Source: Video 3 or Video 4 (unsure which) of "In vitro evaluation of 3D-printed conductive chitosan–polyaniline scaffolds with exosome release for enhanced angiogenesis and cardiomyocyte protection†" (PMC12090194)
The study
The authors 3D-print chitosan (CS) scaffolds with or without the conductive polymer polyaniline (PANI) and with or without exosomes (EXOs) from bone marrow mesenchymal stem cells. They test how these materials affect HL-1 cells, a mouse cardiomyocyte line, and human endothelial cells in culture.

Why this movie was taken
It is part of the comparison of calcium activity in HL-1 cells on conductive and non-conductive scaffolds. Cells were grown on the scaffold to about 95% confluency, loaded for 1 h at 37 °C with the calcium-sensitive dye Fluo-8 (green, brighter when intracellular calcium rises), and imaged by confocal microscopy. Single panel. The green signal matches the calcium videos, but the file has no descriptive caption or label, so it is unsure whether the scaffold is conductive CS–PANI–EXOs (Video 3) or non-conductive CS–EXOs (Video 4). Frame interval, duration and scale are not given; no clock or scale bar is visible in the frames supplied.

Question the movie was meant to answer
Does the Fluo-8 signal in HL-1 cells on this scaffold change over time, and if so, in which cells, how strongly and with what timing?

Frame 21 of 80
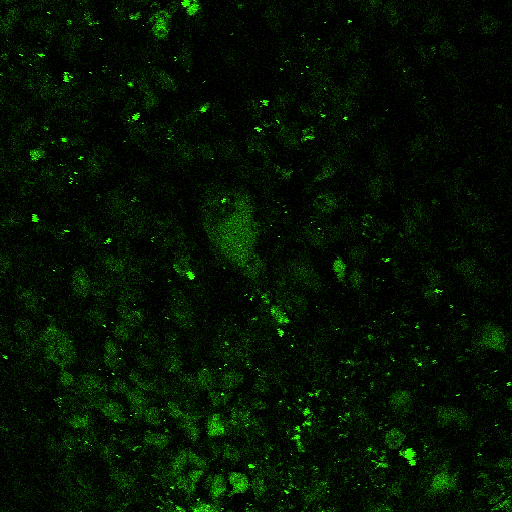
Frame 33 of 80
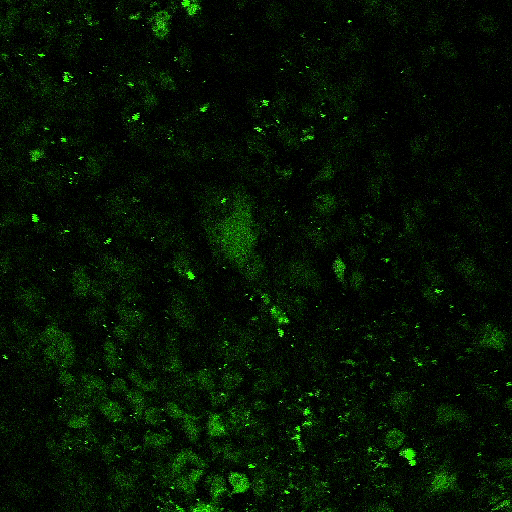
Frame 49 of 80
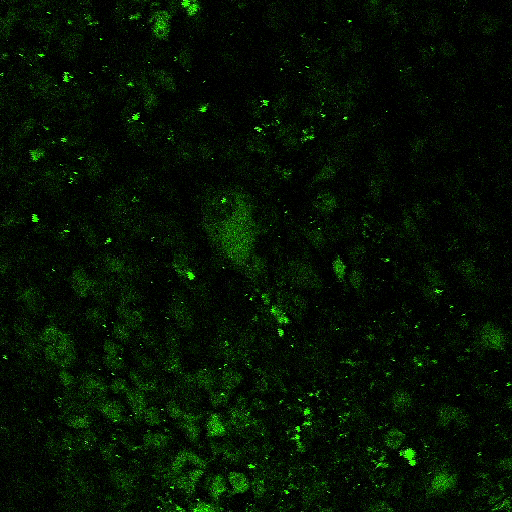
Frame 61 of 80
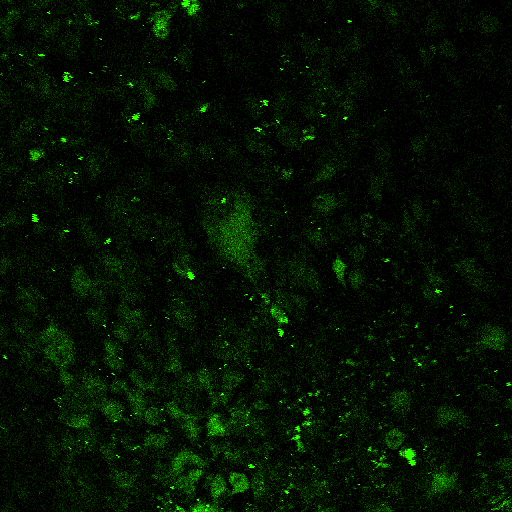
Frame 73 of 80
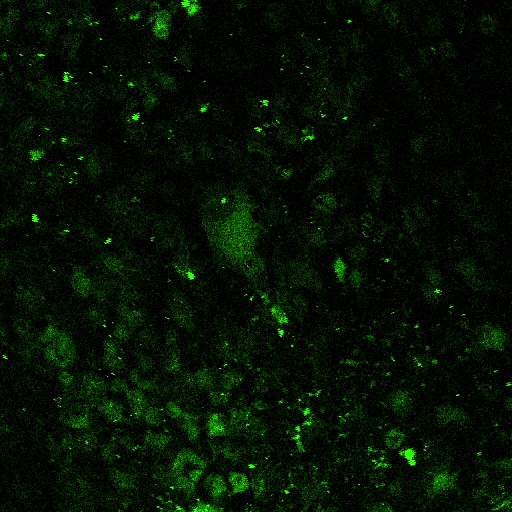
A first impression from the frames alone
One cell fails to relax after a normal beat and holds high calcium across two more beats. Seen: this cell follows earlier beats and is dim again at frame 34, but is very bright by frame 37, stays bright through 39, 41 and 43, and is falling by 46. Its touching neighbours keep cycling normally. The onset on a shared beat suggests that the ordinary trigger started it. Inference: failed termination of store release, a prolonged depolarisation, or a brief membrane leak could each produce it. The lack of visible spread is itself informative, because neither calcium nor prolonged activity passes noticeably to neighbours.

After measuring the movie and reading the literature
One beating cell's slow, solitary calcium surge
In a sheet of mouse heart-muscle cells beating in step, one cell once added a calcium surge of about ten video frames on top of its beats, then beat more weakly for a while, while the cells beside it did not change.

This rests on one event in one cell of 138 beating sites. No voltage, drug or viability test exists, so the cause is untested.

The movie shows cells beating together once every four frames. One small rounded cell near the lower edge follows that beat until frame 35. From frame 36 to 45 it stands far above what its tissue predicts, peaking at frames 39-40 with up to 62% of its pixels clipped, and it is back at its trough by about frame 48. Its outline stays put, nothing drifts, and the picture of the cell matches its earlier self. A passing object, a focus change or a splice is very unlikely. Neighbours do not measurably change.

The first reader saw a beat that failed to relax. The signal is indeed level from frame 35 to 36, but it then climbs for several frames. The beat also goes on. When a smooth hump and the tissue's beat are fitted together to the dimmer pixels, a beat of about half the usual size is needed (0.93-1.14 against 2.07), and only at the correct phase; beats shifted by one to three frames do not fit. The cell was still answering its neighbours. The half size may be real or may come from dye or display compression.

Afterwards its beats were 0.55 of their earlier size, the lowest of all 138 sites, and later 0.89. Resting signal stayed at 0.90. The ratio of beat to rest fell from 1.53 to 1.28 and returned to 1.45-1.55, which dye loss alone would not do. I read this as slow release that partly emptied a store which then refilled (about 50%). A brief leak, failed termination and prolonged depolarisation remain open.

The other calcium movie has two cells with repeated slow events, found by eye; the strict test finds none there. In its beating cell, beats are weaker after three of four bumps and stronger after one, so the weakening is not a rule. Onsets near beats mean little when beats come every three or four frames.

The paper does not report the event. Its Fig. 5b traces match the field means of the two calcium movies, making this file very probably the non-conductive Video 4, at about 0.43 s per frame, and the surge about 4-5 s. Fig. 6 shows fewer Cx43-positive cells on plain chitosan, but this cell's coupling is unmeasured.

Extra and long-lasting release are known. What may be new is the sequence in one entrained HL-1 cell; interest is modest.

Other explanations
1. Failed termination of the frame-35 release (first reader), about 15%. For: level from 35 to 36 when it should fall. Against: slow further climb and continued phase-locked beats, which need store calcium or entry still under beat control. Not excluded. 
2. Prolonged depolarisation, about 10%. For: starts at a beat. Against: a beat component continues at the correct phase; neighbours show no lengthening. Voltage test cannot be run. 
3. Brief membrane leak or photodamage, about 20%. For: rounded bright cell; diastolic level stays at 0.90 (rank 7 of 138) and beats stay at 0.89, which dye loss could give. Against: the systolic/diastolic ratio falls and recovers, which dye loss alone would not do; shape unchanged. Viability test cannot be run. 
4. Drift, focus, splice or scaling, under 3%: fixed outline, no drift, unchanged neighbours. 
Clipping flattens the top but cannot create the event. The rest is unassigned.

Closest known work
Nearest opened: PMC8802108 (passages): extra calcium 'spark' events in HL-1 cells, controls included, raised by 512 µM aminophylline. Same: HL-1, extra release besides the beat. Differs: line scans, short events, drug. 
PMC4701461 (passages): long-lasting sparks, hundreds of ms to seconds. Same: prolonged release. Differs: local, modelled. 
PMC3938655 (passages): HL-1 functional heterogeneity, slower transients in one clone. Differs: no seconds-long solitary event. 
PMC4293009 (passages): thromboxane-receptor calcium and IP3-linked death in cardiomyocytes. Differs: agonist, no solitary surge. 
PMC7864251, PMC6479489: abstract openings only. 
Left as possibly new: a whole-cell surge in one HL-1 cell with phase-locked beats riding on it and weak, largely recovering beats afterwards; n=1.

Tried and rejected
Passing object, drift, focus, splice. Spread to neighbours: none above noise. Direction of spread inside the cell: parts rise together, unresolved at this frame rate. My own earlier claim of a near-normal beat at frame 39: narrowed to about half. Post-event weakening as a general rule: 3 of 4 bumps in one s002 cell, 1 against, other cell mixed. Onset timing as evidence of a beat trigger: uninformative. The run test finds 0 of 171 sites in s002 and misses events seen by eye, because irregular beats widen its noise, so '1 of 138' could also miss weaker events here; a median-filter search was too noisy (31 and 102 hits). Scaffold comparison not attempted: one movie each.

